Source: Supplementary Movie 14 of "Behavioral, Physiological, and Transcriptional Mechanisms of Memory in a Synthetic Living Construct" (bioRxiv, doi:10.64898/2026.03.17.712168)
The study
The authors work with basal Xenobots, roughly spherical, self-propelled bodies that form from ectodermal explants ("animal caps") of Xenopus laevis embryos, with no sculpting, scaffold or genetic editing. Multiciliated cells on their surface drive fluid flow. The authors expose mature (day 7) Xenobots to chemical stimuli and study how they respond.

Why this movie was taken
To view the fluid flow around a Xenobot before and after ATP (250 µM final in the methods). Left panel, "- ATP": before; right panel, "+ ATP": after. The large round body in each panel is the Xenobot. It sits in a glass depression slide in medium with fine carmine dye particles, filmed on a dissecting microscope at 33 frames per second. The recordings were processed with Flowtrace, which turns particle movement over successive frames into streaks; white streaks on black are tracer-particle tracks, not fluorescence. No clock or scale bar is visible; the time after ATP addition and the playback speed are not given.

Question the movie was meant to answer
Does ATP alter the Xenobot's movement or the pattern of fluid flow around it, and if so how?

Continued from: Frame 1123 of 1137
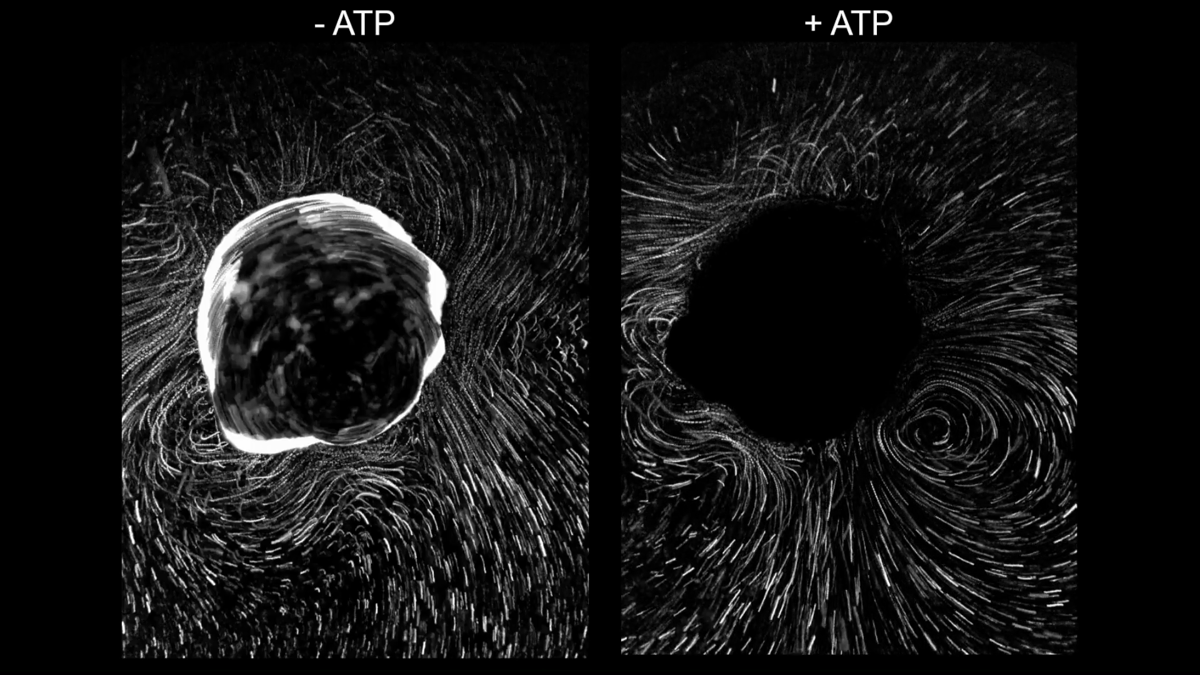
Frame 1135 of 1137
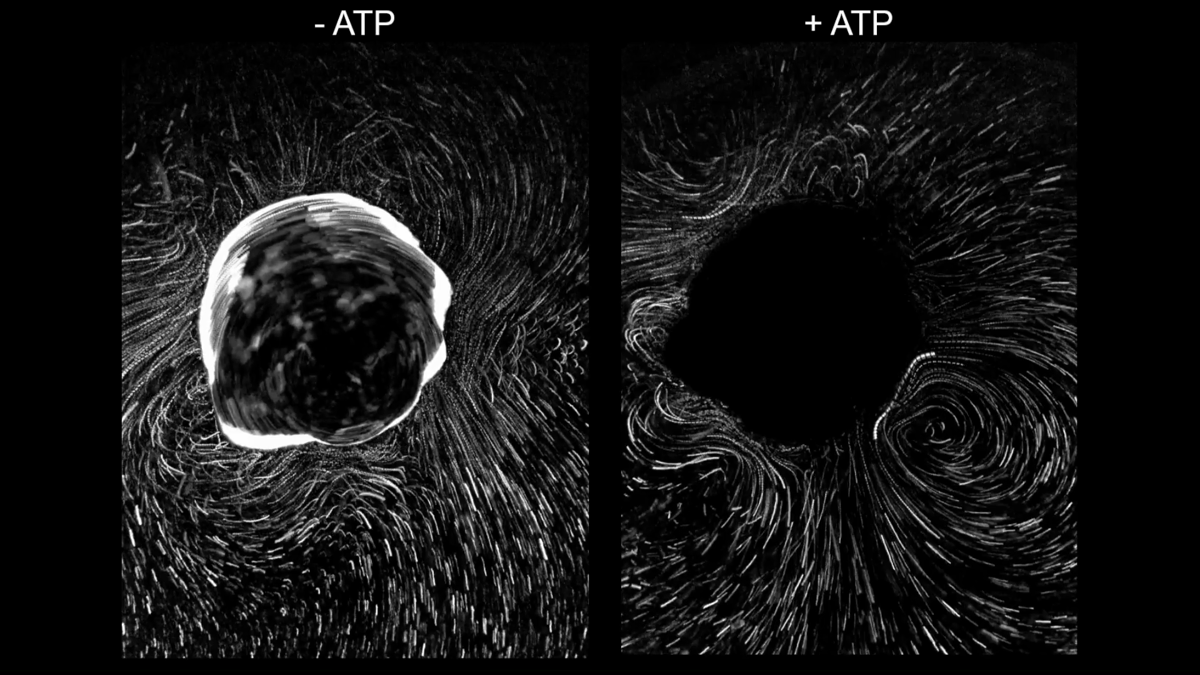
With ATP, the Xenobot holds still while its cilia keep pumping, and this moment sets the end of that recording beside its start. The tracks switch abruptly and the bright tracer from the opening reappears, so this clip has restarted too, about two frames after the other. The two jumps are therefore the same replay and say nothing about ATP. Body and vortex centre match closely at both ends, while loops by the left bulge and the upper flank differ, so the main circulation is stable and only local flow varies.

The tracer's head creeps down along the right flank as its tail shortens, confirming the inflow and downward sweep. Its dots look more widely spaced mid-flank, so fluid probably speeds up beside the ciliated surface.

Before ATP, the body replays a few degrees of clockwise turning. Overall, ATP is associated with lost locomotion and persistent pumping; whether thrust became balanced or the body stuck remains unresolved.

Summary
The basal Xenobot's multiciliated cells push fluid along its surface; the body moves only when their combined thrust leaves a net force or torque. With no clock or known playback speed, frame numbers are used. Before ATP (frames 1–565), the body turned clockwise through about 170 degrees around a point some 0.4 of a body radius off its centre, shifting right, down, then left. It turned at just over 0.3 degrees per frame for most of this, then slowed to about 0.2. Inflow, outflow and eddies turned with it, so the layout of cilia largely sets the flow, with drag from the moving body contributing. With ATP, the body neither turned nor travelled. Fluid still ran in to the right flank and down along it, streamed away beneath the body, and arrived from above to leave past the upper left flank. One large vortex kept nearly the same centre while smaller loops varied. Both recordings restart at about frame 567 and again at about 1123–1125, so later frames replay the same behaviour and are not independent evidence.

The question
Partly answered. This Xenobot turned and drifted before ATP (frames 1, 91, 223, 364, 565) but stayed still in the recording with ATP, while fluid kept moving around it. Locomotion was therefore lost without loss of pumping. The flow also differed in the dish: eddies swept around with the body before ATP, but the main vortex stood still with ATP (frames 1, 364). Seen relative to the body, the two patterns share much of their layout: around frame 91, when the body lay within about 10 degrees of its orientation with ATP, it already had outflow at the upper left, inflow at the right and a stream leaving below. They are not identical, and the study's companion velocity map (Supplementary Movie 16) shows weaker and fewer fast patches with ATP. Much of the difference could thus come from the body stopping, alongside some weakening or rearrangement of thrust. The movie does not show the transition, a vehicle control, recovery or beat frequency, so it cannot establish cause or separate rebalanced thrust from adhesion.

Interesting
1. The body turned about an off-centre point that stayed fixed in the dish to within a few per cent of a body radius. This could reflect uneven ciliary thrust or a contact with the glass. The pivot is clear; its cause is not. Lifting the body off the glass, and mapping cilia by acetylated tubulin staining, would test it.

2. With ATP, the main vortex persisted while loops by the left bulge and upper flank rearranged. Local ciliary activity might fluctuate, or tracers might cross different depths. I am confident of the difference, unsure of its source. High-speed imaging of cilia with calcium imaging, alongside particle tracking in depth, could separate these.

3. The pumping layout partly survived while locomotion did not. A modest loss of thrust in some ciliated fields might balance the rest, or mucus might tether the body; both are guesses. Measuring tracer speed and beat direction relative to the body, nudging it, and washing out ATP or blocking purinergic receptors would test them.

